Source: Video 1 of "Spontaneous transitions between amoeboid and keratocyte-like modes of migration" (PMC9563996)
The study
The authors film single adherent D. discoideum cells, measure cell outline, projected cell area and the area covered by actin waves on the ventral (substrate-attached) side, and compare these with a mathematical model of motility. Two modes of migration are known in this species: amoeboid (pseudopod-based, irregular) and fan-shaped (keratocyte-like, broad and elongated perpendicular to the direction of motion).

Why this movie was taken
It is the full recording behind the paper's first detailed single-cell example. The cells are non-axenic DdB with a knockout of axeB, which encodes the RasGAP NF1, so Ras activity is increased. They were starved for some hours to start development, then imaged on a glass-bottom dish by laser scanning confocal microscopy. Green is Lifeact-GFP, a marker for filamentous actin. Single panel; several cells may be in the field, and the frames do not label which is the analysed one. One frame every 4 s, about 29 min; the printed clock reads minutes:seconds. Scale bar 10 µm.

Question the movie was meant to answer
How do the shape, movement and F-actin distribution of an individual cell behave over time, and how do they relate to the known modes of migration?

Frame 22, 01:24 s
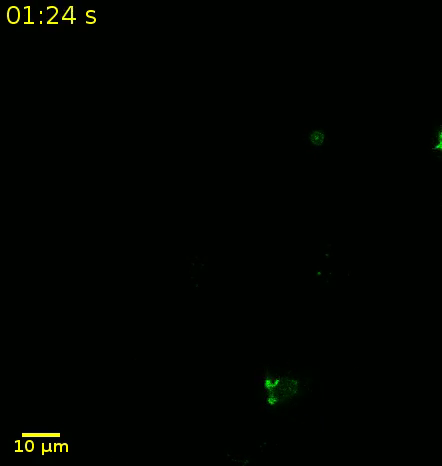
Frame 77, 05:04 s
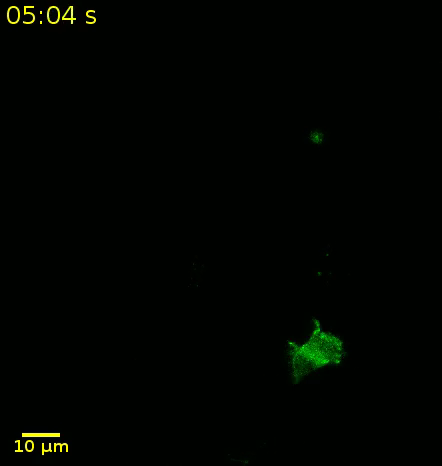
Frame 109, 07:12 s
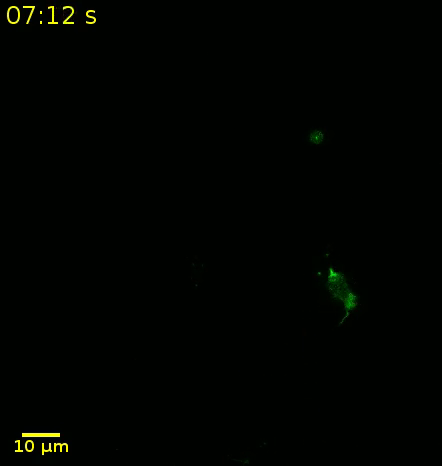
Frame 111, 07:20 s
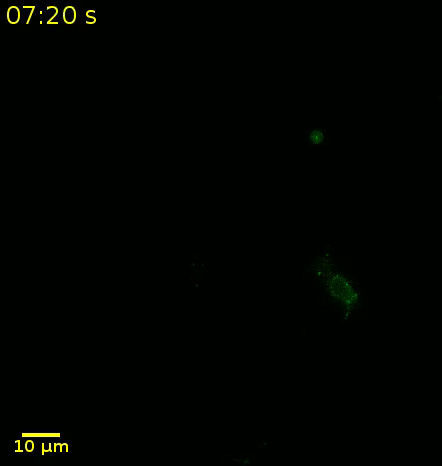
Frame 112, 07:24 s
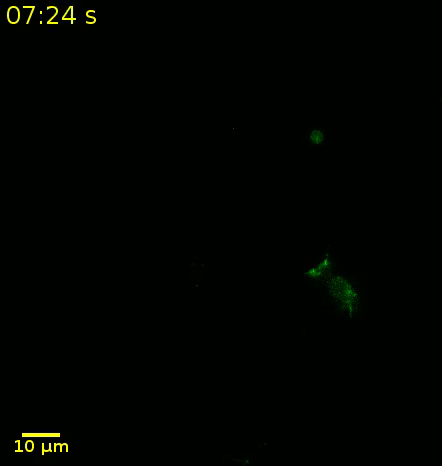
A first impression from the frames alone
One cell switches repeatedly and without a visible trigger between small rival pseudopods and wave-driven spreading and travel. Seen: F-actin is confined to small, short-lived sites at 00:20-01:24, 06:28-08:30, 25:08-26:16 and 28:52-29:24. It covers most of the footprint in three episodes between (about 02:30-06:10, 08:40-24:20, 26:40-28:20), and in the last half minute it starts to spread again. The footprint is roughly two to three times larger in the wave state. Inference: genotype and substrate stay the same, so amoeboid and fan-like behaviour are probably transient states of one excitable network (bistable or noise-driven), not fixed cell types. Ras/PIP3 and myosin II are not imaged, and there is no NF1-positive control.

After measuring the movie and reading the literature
One amoeba repeatedly switches its way of moving
A single amoeba with overactive Ras goes back and forth between a small form with short-lived protrusions and a broad form filled by an actin wave; this is the source paper's own main result, plotted there for this very cell.

What this movie cannot test comes first: the cause of the switches. Ras, PIP3, myosin II and cell volume are not imaged, there is no NF1-positive control, and a diffusible trigger is not excluded.

What is seen, in one cell: it alternates between a small ventral footprint with actin in small edge patches and a broad footprint mostly filled with actin. Every frame was segmented. There are three complete spread episodes, about 2.5-6.3, 8.7-25 and 26.7-28.9 min, and a fourth starts as the recording ends. Six switches hold at all nine threshold pairs; five pairs add a dip near 21-22 min. Footprint is about 101 against 197 um2, so nearer twofold than threefold.

Two preferred levels are real in this record. The two-component fit beats all 200 artificial series with the same autocorrelation, for coverage and for area. The low level is broad, however, and an oscillator could also give two levels. Bistability is therefore compatible but not shown.

Imaging faults are unlikely. An immobile particle changes by only about 6%, the neighbour does not follow, and no visible cell comes within 19 um. Frames 394-406 show one patch growing to fill the cell. The collapsed cell probably lifts partly out of the ventral plane, which exaggerates the area change.

In other mutant cells, 3 of 4 movies show one or two switches by the same measurement. The fourth, a stable fan, shows none, but is short. Repeated cycling is seen in 1 of 5 cells.

'Wave-driven travel' is too broad. Of three spread episodes, one travels along its long axis, one is partly fan-like and reverses, and one hardly travels. The authors already discuss unstable and stationary fans.

The paper reports the finding in full. Figure 2 is this cell, with area, wave area, their ratio and its histogram. The text gives 48 events in 94 recordings and argues that both modes coexist in one cell. Its model assumes two target coverages. Reversible shape changes were already noted in gmfA-null cells and ventral wave cycles in PMC3199247.

Verdict: observation confirmed; transient states within one cell supported; the bistable or noise-driven mechanism untested. Nothing in the main finding is new, so interest is low.

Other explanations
1. Focus drift or acquisition change, about 2%: particle changes about 6%, neighbour does not follow, although particle brightness does correlate with coverage, r = 0.45.
2. Lifting out of the ventral plane exaggerates the area change, about 80% as a contributor: total in-plane signal falls about 2.5-4-fold and the cell appears in pieces at frames 376-382. It does not explain patch growth. No volume marker.
3. Excitable cycling or relaxation oscillation rather than bistability, about 40%: repeated episodes resemble the ventral wave cycles of PMC3199247; very unequal durations (about 4, 16-17 and 2 min) speak against a regular oscillator.
4. Contact, about 3%: no visible cell within 19 um at any time, but cells outside the field or dim ones are not excluded. Diffusible cue, flow or light, about 10%: untested.
5. Arbitrary split of a continuum, about 7%: surrogate test rejects a Gaussian continuum; intermediates remain. Videos 2, 3 and 7 have clearer two-level records.

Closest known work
PMC9563996 (opened): same cell, same observation, same interpretation. Nothing in the main finding is left as new; only per-episode speed and orientation are added here.
PMC8727941 (opened at passages): some gmfA-null fan-like cells transiently become normal in shape and return; same reversible change, other mutant.
PMC6799977 (opened at passages): wild-type cells in three modes; transitions on latrunculin B, so induced.
PMC8666840 (opened at passages): same modes with myosin and traction; cells followed up to about 10 min.
PMC3199247 (opened at passages): five cycles of ventral wave expansion and retraction in one cell over 21 min; after actin depolymerisation, not described as migration-mode switching.

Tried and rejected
Focus drift, global change, contact, repeated frames, threshold choice and autocorrelated noise were tested and do not explain the switches. An earlier statement that neighbours were at least 37 um away before all measurable switches was wrong: before the 24.5-25.5 min breakdown the gap was 25-29 um. Two attempts on Video 3 followed a cell that left the field; tracking from frame 40 on the right cell covered 400 of 400 frames. Orientation used only frames with aspect ratio above 1.2.

